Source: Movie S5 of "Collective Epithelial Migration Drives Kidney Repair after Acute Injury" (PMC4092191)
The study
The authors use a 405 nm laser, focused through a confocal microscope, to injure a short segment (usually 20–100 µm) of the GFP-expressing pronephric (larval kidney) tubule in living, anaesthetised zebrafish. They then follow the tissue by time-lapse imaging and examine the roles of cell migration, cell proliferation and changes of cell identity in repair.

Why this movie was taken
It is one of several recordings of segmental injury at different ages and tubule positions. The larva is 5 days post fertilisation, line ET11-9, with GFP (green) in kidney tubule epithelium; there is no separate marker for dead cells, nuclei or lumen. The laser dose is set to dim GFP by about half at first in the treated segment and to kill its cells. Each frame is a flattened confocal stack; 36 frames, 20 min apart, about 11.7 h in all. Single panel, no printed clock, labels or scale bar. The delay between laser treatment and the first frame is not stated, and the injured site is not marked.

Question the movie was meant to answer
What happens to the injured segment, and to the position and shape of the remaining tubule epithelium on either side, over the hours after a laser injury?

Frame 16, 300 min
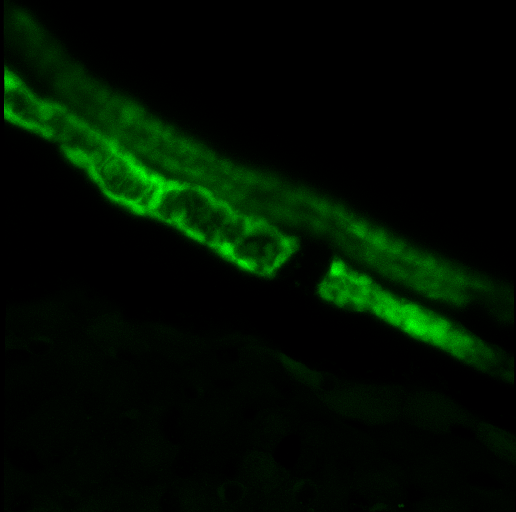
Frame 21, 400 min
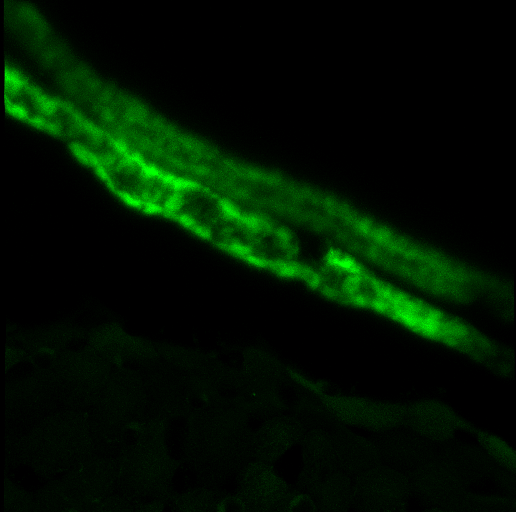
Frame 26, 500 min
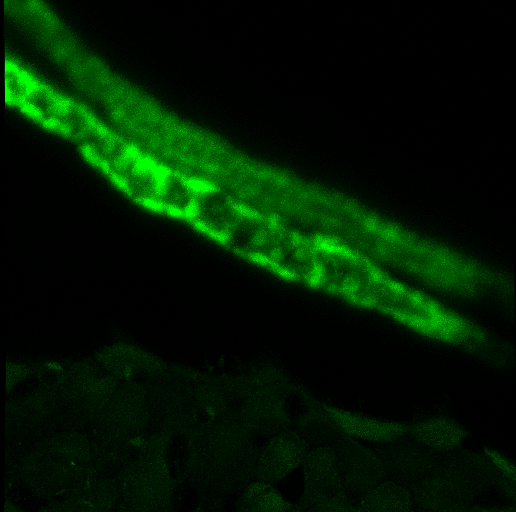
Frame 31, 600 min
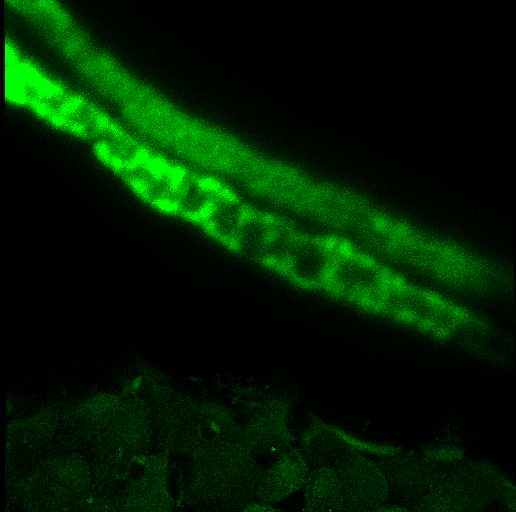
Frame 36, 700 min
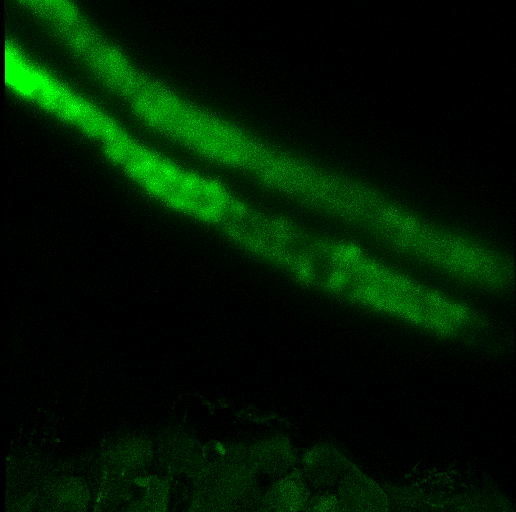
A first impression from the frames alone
The cavity at the join may be a remnant of the gap with an incomplete wall, not a new lumen. Seen: the pocket that grows from about 520-540 min becomes the darkest spot in the repaired tubule, darker than most upstream chambers, which keep a haze of GFP. It is still visible at 700 min, when blur has hidden the other lumens. It lies close to where the unfilled inner pocket was at 440 min. Inference: in a flattened stack a closed tube should add signal from the walls above and below its lumen. A nearly black pocket could therefore mean that the near or far wall is missing or extremely thin. The two visible side walls would then be the edges of a bridge that has not closed around its full circumference. The notes treat it as a cavity within the tube; that is possible, but a side hole or one-sided bridge fits too. Low GFP in stretched cells and a particularly wide lumen are the main alternatives.

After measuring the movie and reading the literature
Pocket at kidney repair seam is swollen lumen
In this one zebrafish the dark pocket at the mended spot of the kidney tubule does not come from the leftover wound notch, which shifts to the outer edge and fades; it forms separately inside the capped, swollen upstream end.

What cannot be tested comes first: a flattened movie cannot show whether a full ring of cells surrounds this pocket in depth. What can be tested is where the pocket came from, in one pocket in one fish.

After the laser kills a short stretch of tubule, the two stumps advance and meet first along the ventral side, near 400 min. At 440 min an open notch remains on the upper side of the join. From 520-540 min a round dark pocket stands beside the join. The first reader asked whether it is the notch, left behind a wall that never closed all round.

The pocket is real. It is darker than the next upstream chamber in 7 of 7 frames from 28 to 34, by 2-15 grey levels, though not before. It is not nearly black: its floor is about a quarter to a third of its walls, while the open gap read 3-5. At 700 min only a weak dip is left in a blurred image.

The proposed origin fails. Notch and pocket are present together in 5 of 5 frames, 24-28, about 35 pixels apart, with bright tissue between. The notch moves to the outer edge, fills in, and merges with the cleft between the tubules. Traced back by optical flow, the pocket lands in the capped upstream end in 4 of 4 settings; the control, seeded on the notch, returns nearer the notch in 4 of 4. The pocket also lies upstream of the bright post at the seam.

Two results went the other way. Forward flow from the old end chamber reached the pocket in only 1 of 4 settings, so the pocket may be a new chamber formed in the same cap. The projected upper wall also grows faint, to 9-17 levels above the floor in frames 33-34. That fits a thin or open wall, or simply dimming and lost focus. Brightness cannot decide, because the cleft outside reads the same as the pocket.

The ordinary explanation is obstruction: debris plugs the injury, the upstream lumen swells, and the swelling passes down as the plug clears. That cause is the authors'; the pixels show only shape changes. The paper states it for this movie, and Fig 2D shows the notch and later the chambers without comment on this pocket. Movie S4 looks similar by eye, the only 1 of 4 movies that could be used. PMC6131511 reports proximal dilatation after laser injury, and dorsal pouches in mutants.

I score it low: a real lumen, an incorrect origin, and a process already described.

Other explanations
1. Gap remnant or side hole with a missing wall: about 0.08. For: near the join; low floor; upper barrier only 9-17 levels above the floor in frames 33-34. Against: separate origin in all 4 flow settings and a firm barrier in frames 24-31. Focus is falling and signal dimming by frames 33-34, which could also explain the faint wall. The floor is 3-10 times that of the open gap, but this is weak evidence: haze had risen, and the cleft outside reads the same as the chamber (27-42 in frames 28-34). Brightness cannot prove or exclude a missing wall.
2. New lumen opened at the seam: about 0.07. For: it enlarges after contact, and the cap rearranges just before. Against: it lies upstream of the seam post and traces to the cap.
3. Display or focus artefact alone: about 0.02. The chamber persists over 12 frames and moves with the tissue.
4. Low GFP in stretched cells: may deepen the darkness; not separable; does not explain position.

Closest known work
Nearest: PMC4092191 (opened; the source): same movie, same upstream dilatation moving distally and clearing; it does not follow this pocket. PMC6131511 (opened by passages): laser-injured pronephros dilates proximal to the injury; in cxcl12a/cxcr4b mutants patency may fail, and dorsal pouches form. Those pouches resemble a side cavity but are a mutant outcome. PMC9322613 (opened by passages): the gap is bridged and lumen patency restored; no chamber lineage. PMC4419198 (opening only): review of zebrafish acute kidney injury. Left as new: only the detail that in this one movie the notch and the pocket are separate spaces.

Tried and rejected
Floor brightness as a test of wall completeness: rejected, because haze and gain change and the cleft outside reads the same as the chamber. An automatic crevice measure at x 355-400 failed (zeros from frame 26) and was dropped. Forward flow from the capped chamber reached the pocket in only 1 of 4 settings, so identity with the old end chamber is not claimed. A minimum search in S4 gave many small cavities; S4 is judged by eye.

